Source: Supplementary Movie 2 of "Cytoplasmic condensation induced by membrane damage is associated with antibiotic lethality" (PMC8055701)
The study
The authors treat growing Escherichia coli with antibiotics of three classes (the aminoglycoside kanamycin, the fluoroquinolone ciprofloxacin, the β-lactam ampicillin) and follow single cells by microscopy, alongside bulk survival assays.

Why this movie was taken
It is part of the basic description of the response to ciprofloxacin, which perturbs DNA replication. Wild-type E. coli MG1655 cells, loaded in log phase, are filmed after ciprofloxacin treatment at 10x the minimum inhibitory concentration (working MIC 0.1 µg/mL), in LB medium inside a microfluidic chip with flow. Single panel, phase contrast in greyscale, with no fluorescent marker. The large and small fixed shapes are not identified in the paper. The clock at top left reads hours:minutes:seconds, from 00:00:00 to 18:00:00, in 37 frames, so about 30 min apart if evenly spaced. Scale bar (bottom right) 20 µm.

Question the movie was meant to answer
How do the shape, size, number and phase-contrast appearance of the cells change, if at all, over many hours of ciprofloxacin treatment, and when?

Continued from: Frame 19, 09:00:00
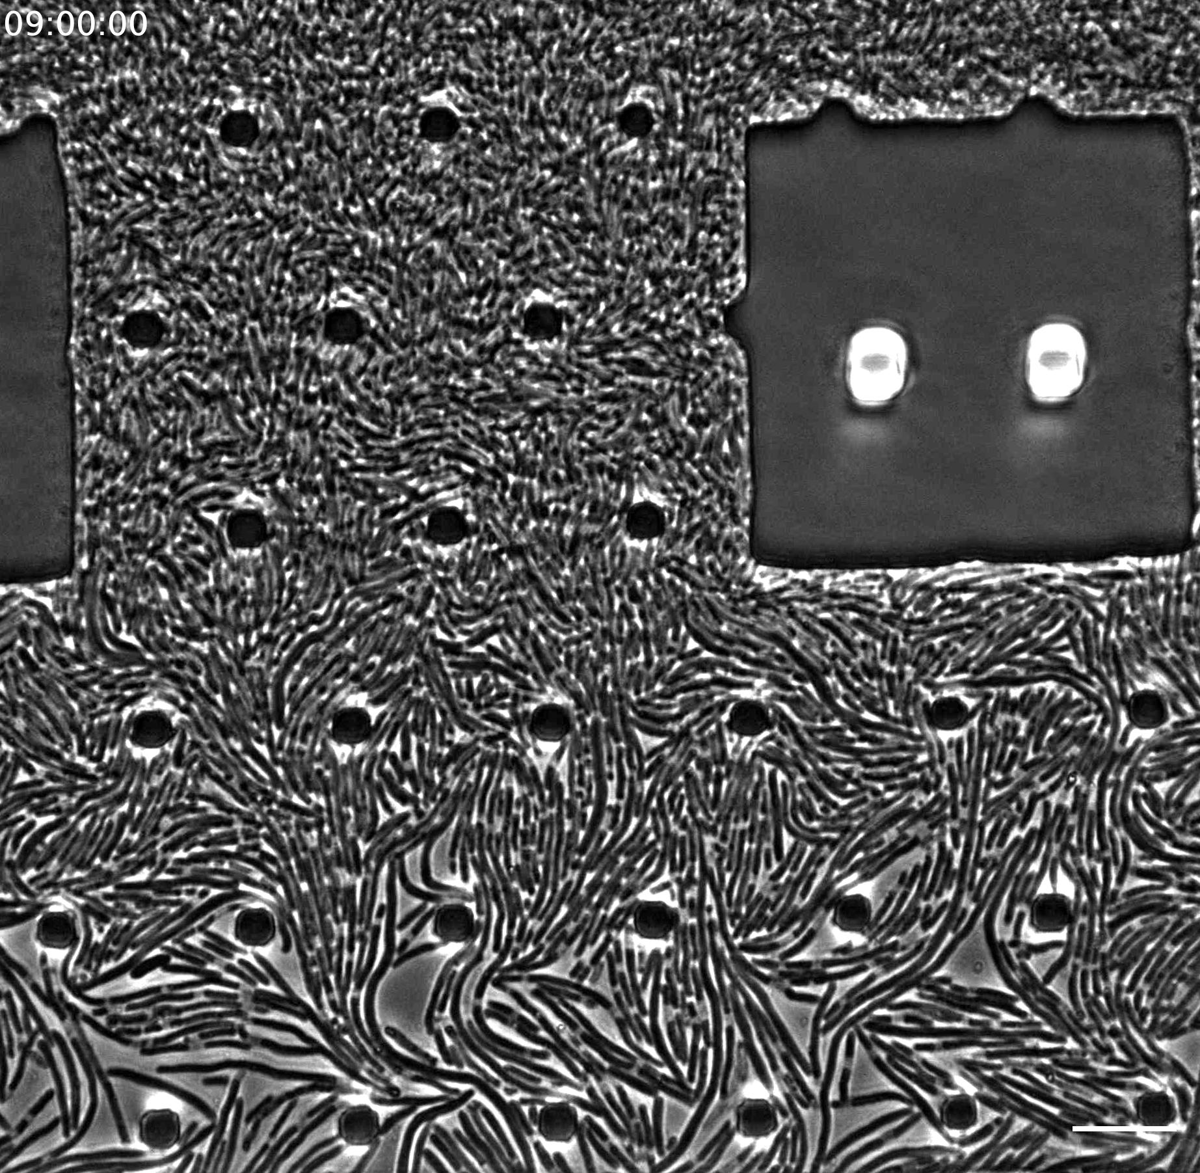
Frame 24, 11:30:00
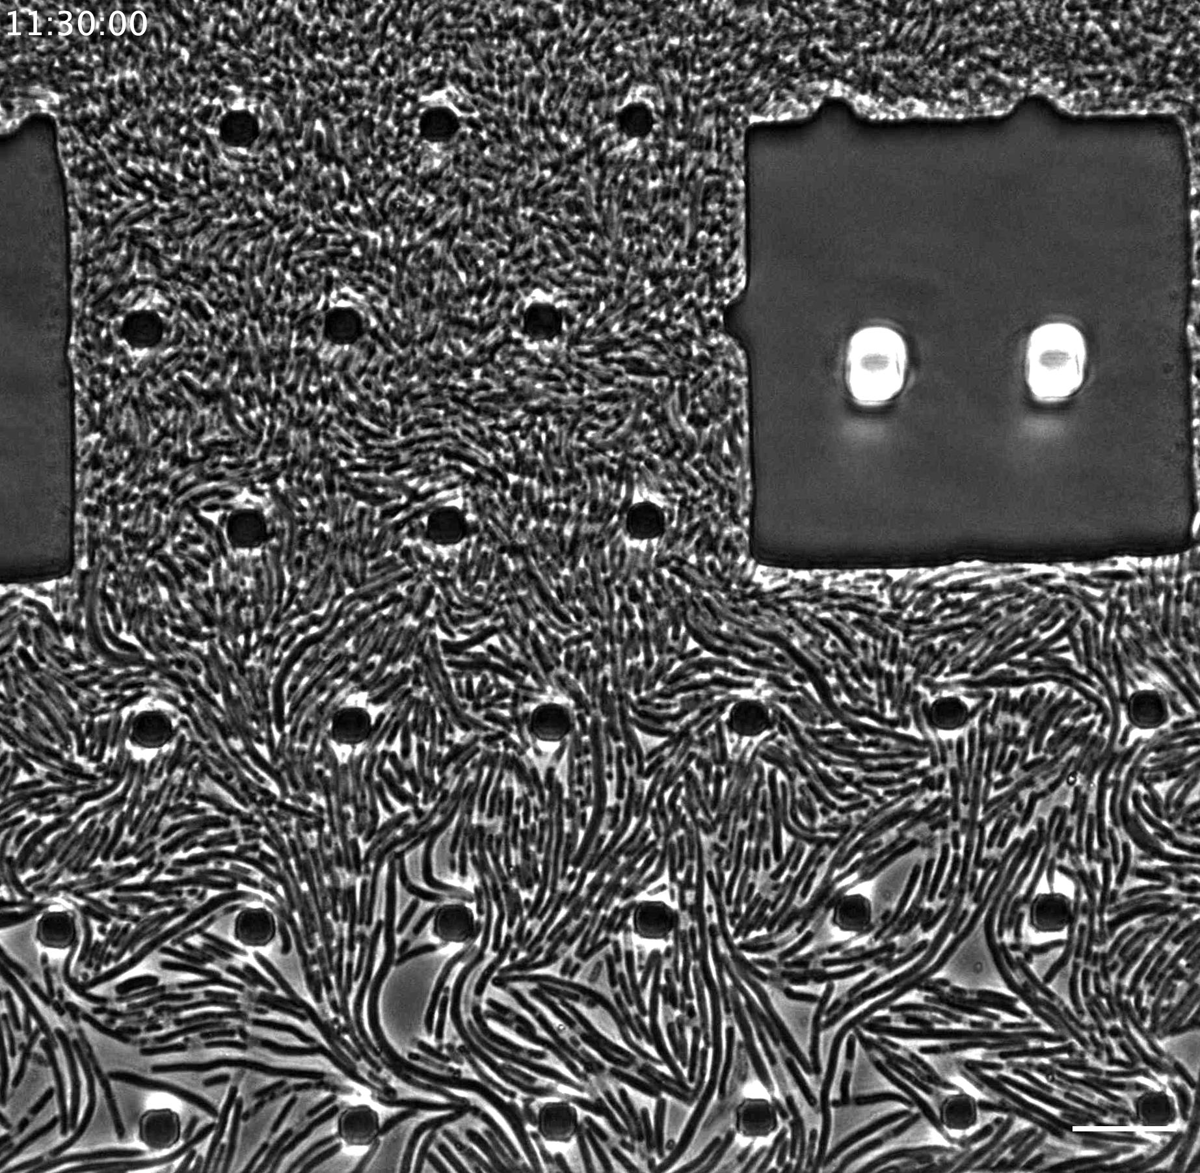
The E. coli remain in growth arrest for 2.5 more hours, long enough for several doublings in fresh LB, but damage to individual cells goes on. The clearest case is a curved filament in an open space between lower posts: dark along most of its length at 08:00, it thins by 09:00 and breaks by 09:30-10:00 into a row of short dark beads that keeps its old curve. A cell does not divide into many pieces at once without growing, so its cytoplasm has probably broken up inside the old envelope. Beside the curved bundle under the central lower post, a rod with a pale body and a dark tip is visible by 11:30, probably a cell that has lost much of its contents.

Elsewhere the filaments keep their course, the open pockets do not fill and the dense sheet holds its packing, so no surviving minority regrows in view. Packing loosens locally: short rods stand apart from the bundle, and a plump, dark cell in a loose group slides several micrometres. Shrinkage, loss of a few cells or flow is more likely than growth, which would press cells together.

Most cells stay phase-dark, so loss of integrity is scattered rather than a wave. Whether drug damage or starvation maintains the arrest is unresolved.

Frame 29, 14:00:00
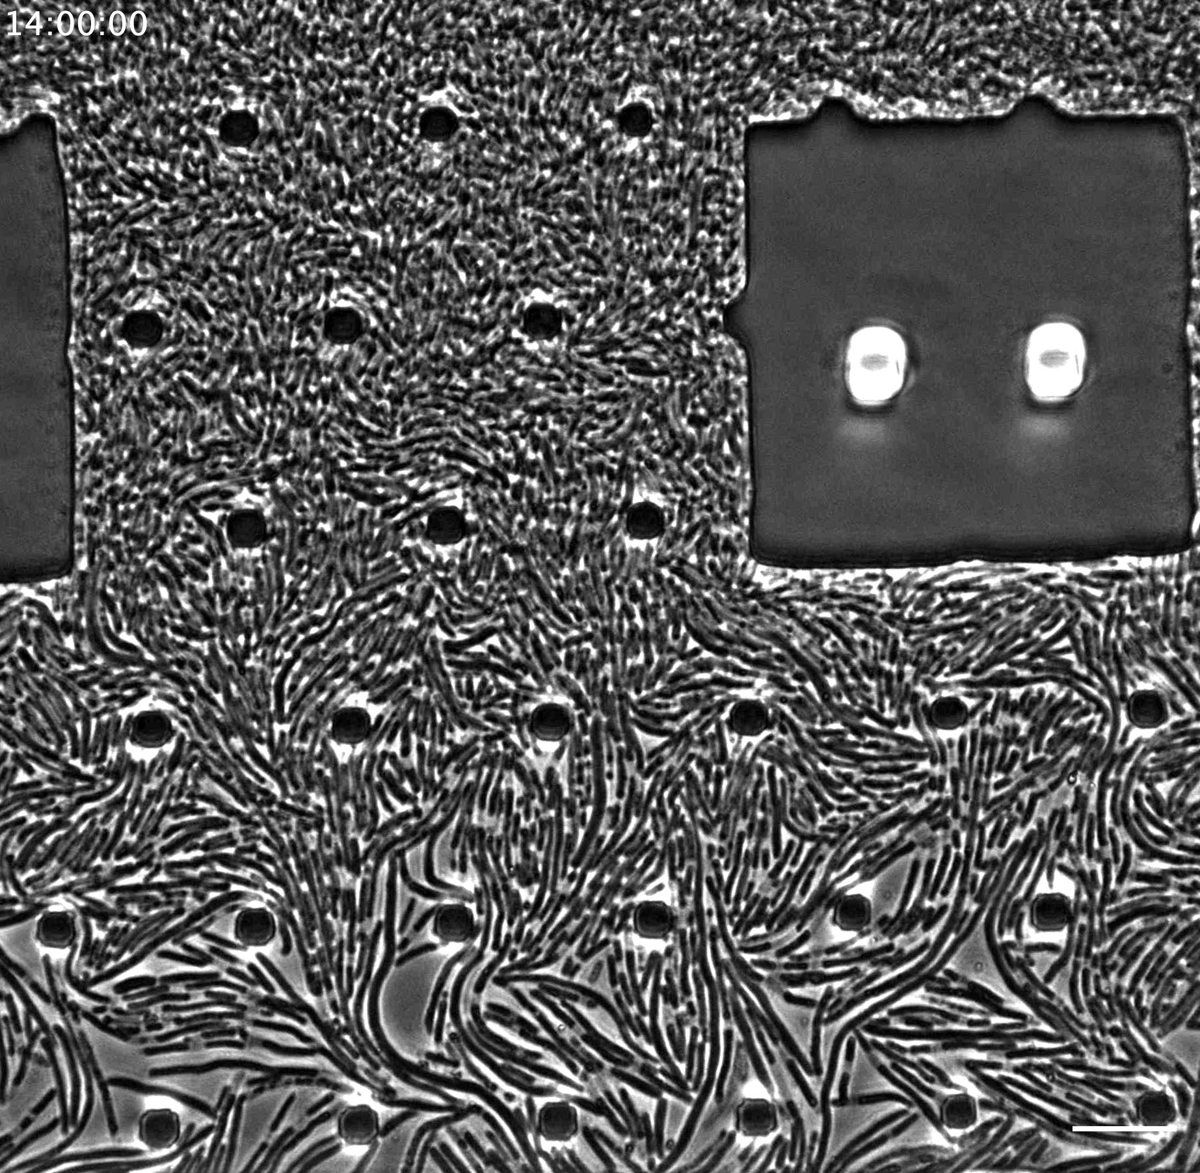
The E. coli stay growth-arrested, with no regrowth and no collapse of integrity over another 2.5 hours. The thick bundle of filaments running between the lower posts keeps its path, and the triangular pocket beside it stays open. In this confined space even a slow-growing survivor should by now have formed a bulge or filled a gap, and none is evident in the resolvable areas.

The only clear changes are local. In the loose group near a lower post toward one edge, rods slide and separate a little while one thick, dark cell keeps its place and density. The filament that broke into beads keeps its row of dark pieces and its curve, and the pale breaks in other cells stay where they were. The pieces neither grow nor drift apart, as expected if each row is still held in one old envelope. Small shifts of neighbouring rods fit flow or settling better than growth.

Most cells remain phase-dark about seven hours after growth nearly stopped, so they still retain dense contents, though often in separate pieces. That needs little net synthesis and does not show they are alive, and damage and starvation remain unresolved as causes.

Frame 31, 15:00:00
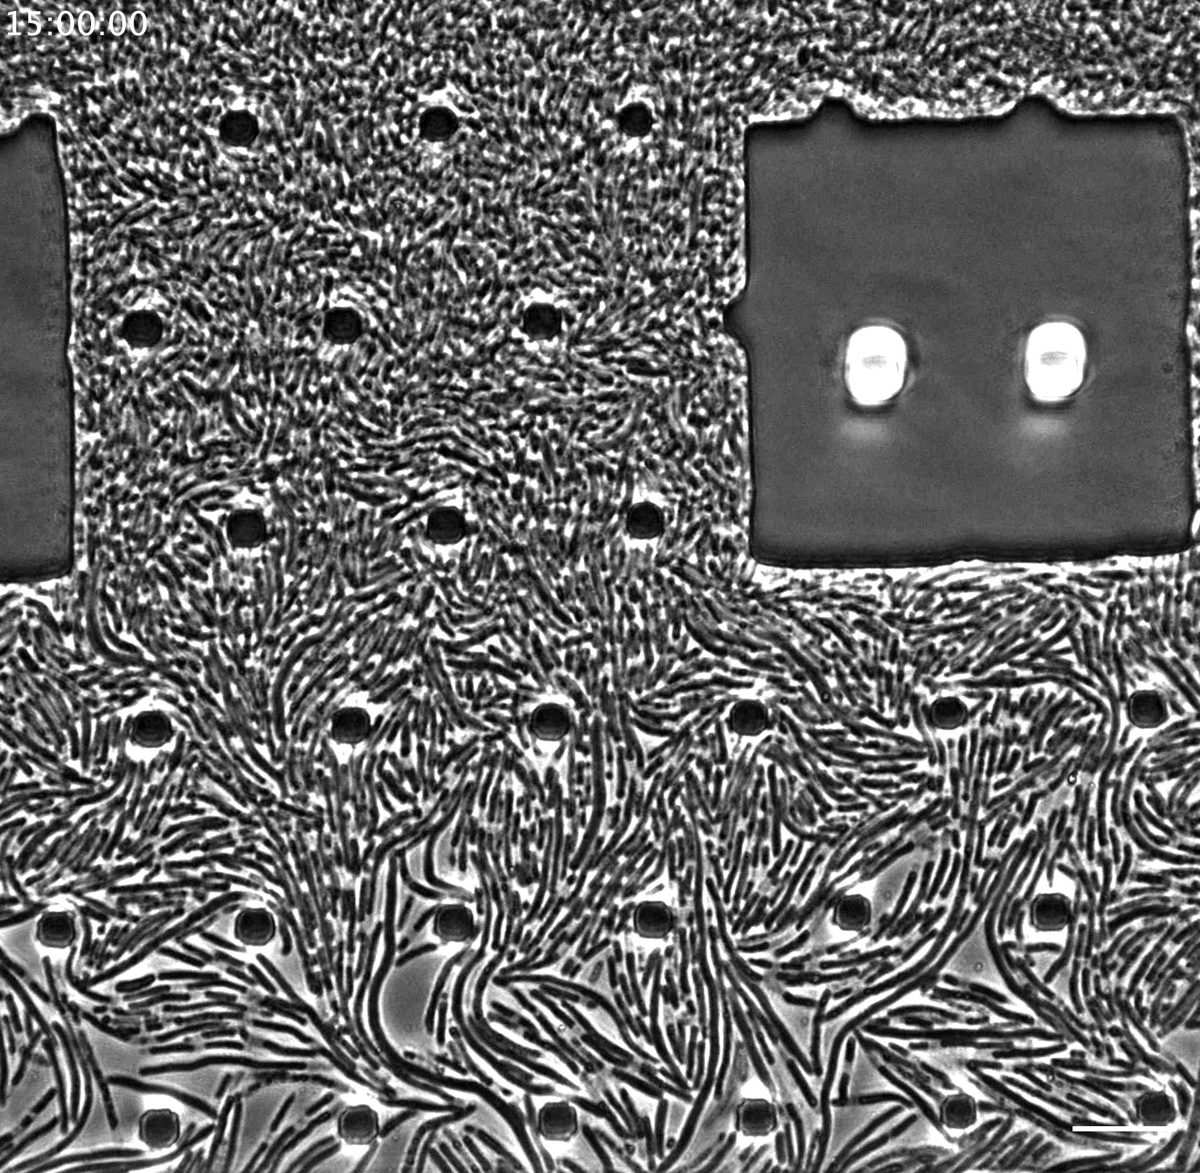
The E. coli stay growth-arrested. The bowed filaments beside the pocket under the central lower post keep their length and curvature, and neither that pocket nor the triangular one further along fills in, although an hour in fresh LB would allow two or more doublings.

The only visible change is a small rearrangement in the loose group below a lower post toward one edge, where a few rods separate slightly and tilt while the bundles around them hold. The rods and the thick, dark cell among them do not clearly lengthen, so flow or settling of unanchored cells explains this better than growth.

Most resolvable cells stay phase-dark. Lysis is still at most scattered: beside the curved bundle lies a rod with a pale body and a dark tip, but no wave of such remnants follows. The slightly sharper cell outlines also affect neighbouring areas together, so focus is a likelier cause than denser cytoplasm. Most cells still retain dense contents, but this interval does not distinguish viable arrested cells from dead ones.

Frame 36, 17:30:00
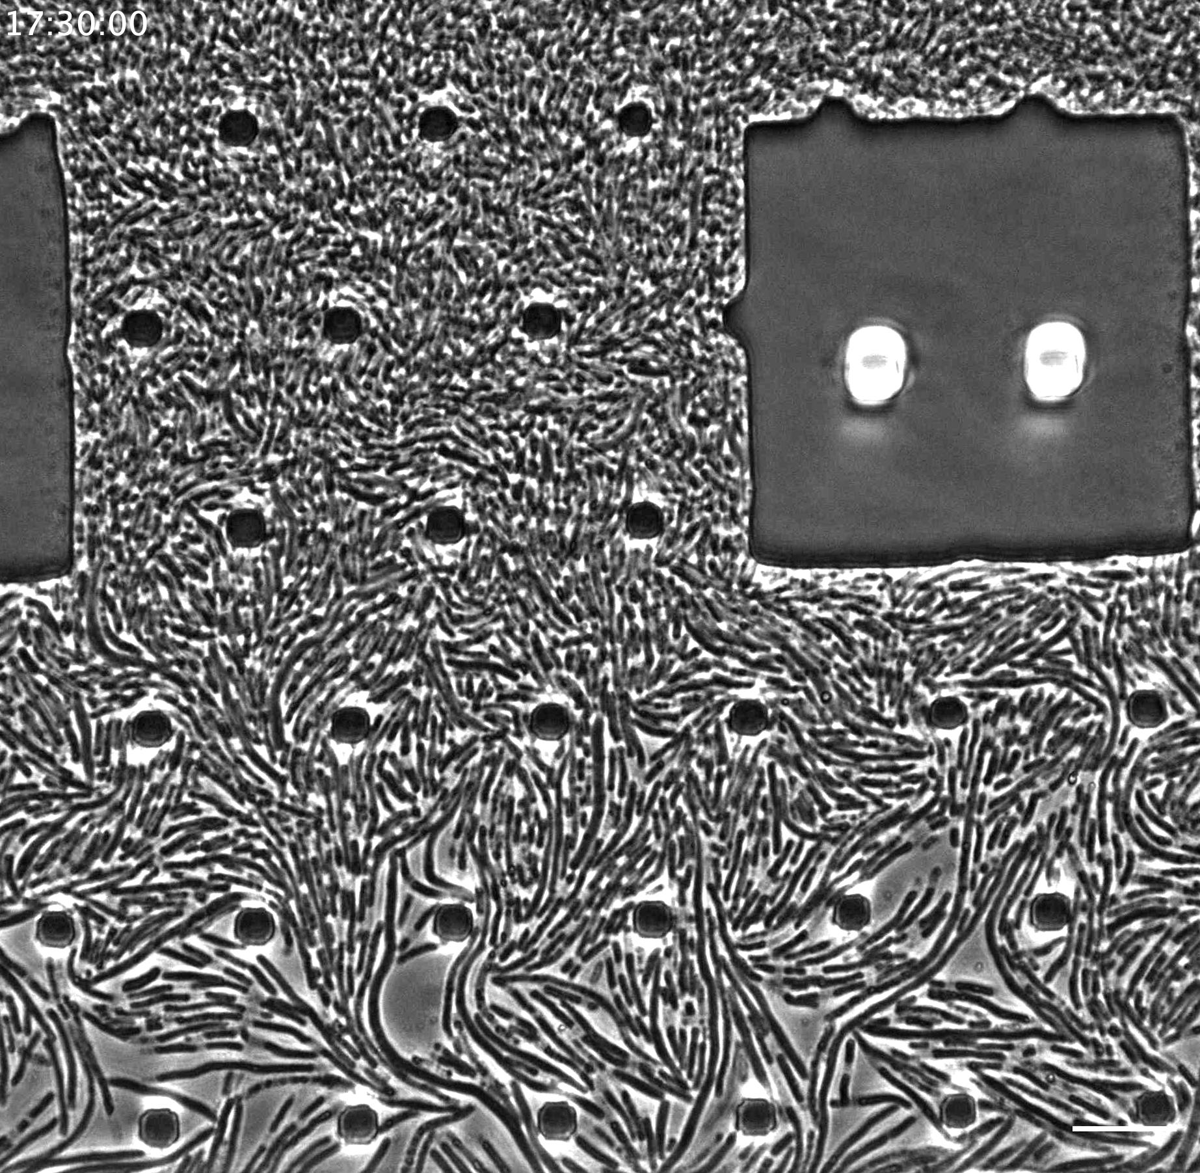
The E. coli stay growth-arrested, but their packing loosens further. The pocket beside one lower post widens mostly between 15:30 and 16:30 as neighbouring short rods draw apart and shift, then changes little. Under the central lower post, short rods that stood apart end up close against the curved bundle, leaving a rounder open space. A short rod at the bend of another bundle is no longer there after about 15:30; it probably slid away, since no pale remnant marks a lysis site.

Growing cells would fill such spaces, so flow, slight shrinkage or occasional cell loss explains this better. The long filaments keep their course without clear lengthening, and the dense sheet barely changes, so no regrowing survivor is evident.

Most resolvable cells remain phase-dark more than ten hours after growth nearly stopped. Ciprofloxacin treatment here has not produced widespread lysis, but whether these intact cells are alive, and whether damage or starvation holds them arrested, remains unknown.

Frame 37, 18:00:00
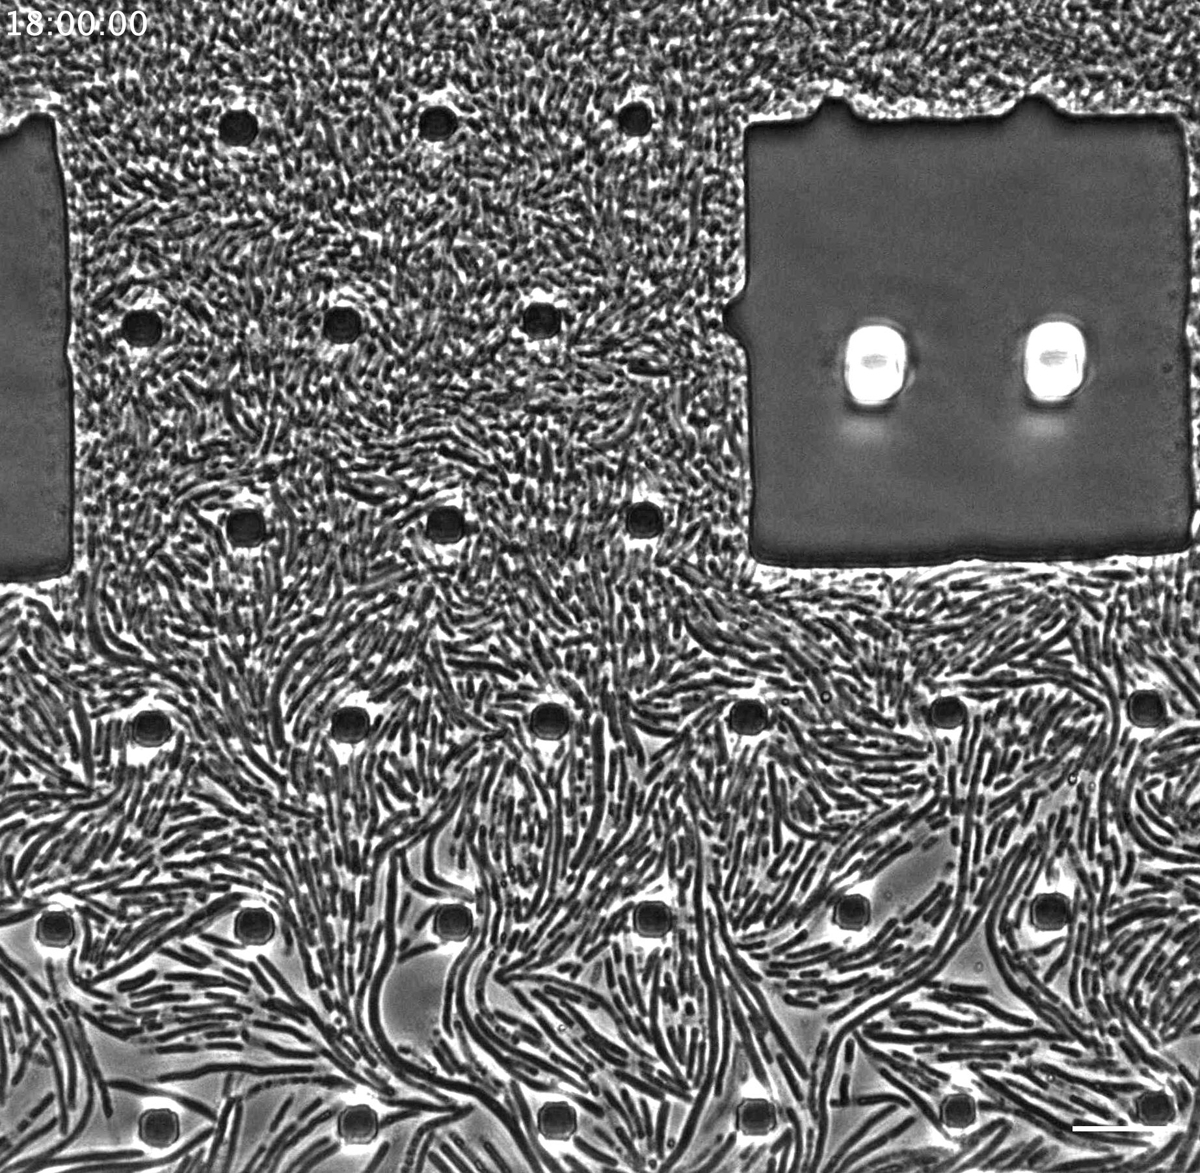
The *E. coli* end the movie still growth-arrested. Over these 30 minutes the filaments curving between the lower posts keep their length, course and neighbours, the triangular pocket stays open, and the dense sheet holds its packing. The one clear local change is beside a lower post, where several short rods swing aside and the open pocket enlarges again. One of two very short, dark bodies at its margin is no longer visible, so it probably slid or washed away, although loss of a small cell cannot be excluded.

Across the 18 hours, uneven filamentation came first. Pale breaks then appeared in many cells at 04:30 as growth began to fail, and growth was near arrest by about 07:00-08:00. The breaks persisted to the end, probably as cytoplasm retracted into pieces within old envelopes. Most cells kept some phase-dark contents, so I saw neither widespread lysis nor regrowth. SulA-type division inhibition fits the long cells, but the persistence of short rods, inflow, crowding, possible starvation and the chip movement at 04:30 prevent attributing the whole pattern to ciprofloxacin. Retained contents also do not establish viability.

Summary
Ciprofloxacin traps gyrase and topoisomerase IV on broken DNA. In other work, the resulting SOS response makes SulA, which blocks FtsZ assembly and produces filaments (PMC8123628). Here, *E. coli* began (00:00) as separate, phase-dark rods of up to about 10 µm, some pinched for division. A few had reached 20–35 µm by 00:30–01:00, but a sheet of mostly short rods filled the space between the large structures by 02:00, through inflow and probably division out of view. From about 02:30 to 04:00, cells among the lower posts elongated to roughly 12–35 µm with little completed division, aligning and buckling into bundles. Between 04:00 and 04:30, pale, cell-wide breaks appeared in many of these cells. They nearly doubled in number by 06:00–07:00 while movement fell away, and growth was near arrest by 07:00–08:00. The breaks persisted to 18:00 and packing loosened, without widespread lysis or visible regrowth. The likeliest reading is filamentation followed by growth failure as the cytoplasm retracts inside the envelope. Drug damage, starvation and crowding could each have contributed.

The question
The movie answers this partly. Shape and size changed first: many cells became long, smooth and curved, clearest at 03:30 and 04:00, with isolated filaments by 00:30–01:00. Short rods persisted, so filamentation was uneven. Cell number in view rose greatly by 03:30, but inflow prevents counting divisions, overlap hides cells in the sheet, and after 04:30 dark pieces cannot be counted as cells. Phase-contrast appearance then changed: cells dark from end to end at 04:00 carried pale stretches from 04:30, and at 09:30–10:00 one filament broke into a row of beads. Most cells kept some dark contents to 18:00. Without an untreated control or viability marker, the changes cannot be assigned wholly to the drug, nor cells called alive or dead.

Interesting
1. Filaments concentrate among the lower posts, while resolvable cells deep in the sheet stay short (03:30, 08:00). Crowded cells may receive less drug or nutrient, or may have stopped growing before they could filament. The pattern is fairly certain, its cause is not. A fluorescent flow tracer and an SOS reporter, with loading density varied, would separate these.

2. The pale breaks appear within one half hour, by 04:30. In a rod standing free, the window grows from about 1.4 to 2 µm and becomes as bright as the medium by 09:00, while its two pieces stay in line. The study's film at ten times this dose also shows pale regions inside the outlines of isolated cells. I am confident in the timing and fairly confident in retraction over late division, but not in its cause: membrane damage, leakage or an osmotic change. The chip moved in the same half hour. Membrane and cytoplasmic labels with a steady medium would tell.

3. Most cells keep dark contents for over ten hours of near arrest, while packing loosens and scattered cells turn pale or beaded. Dead cells may keep their contents, or some may be dormant; loosening could be shrinkage or flow. My confidence in the cause is low. Washing out drug with fresh LB, plus propidium iodide and cell-width measurement, would test this.

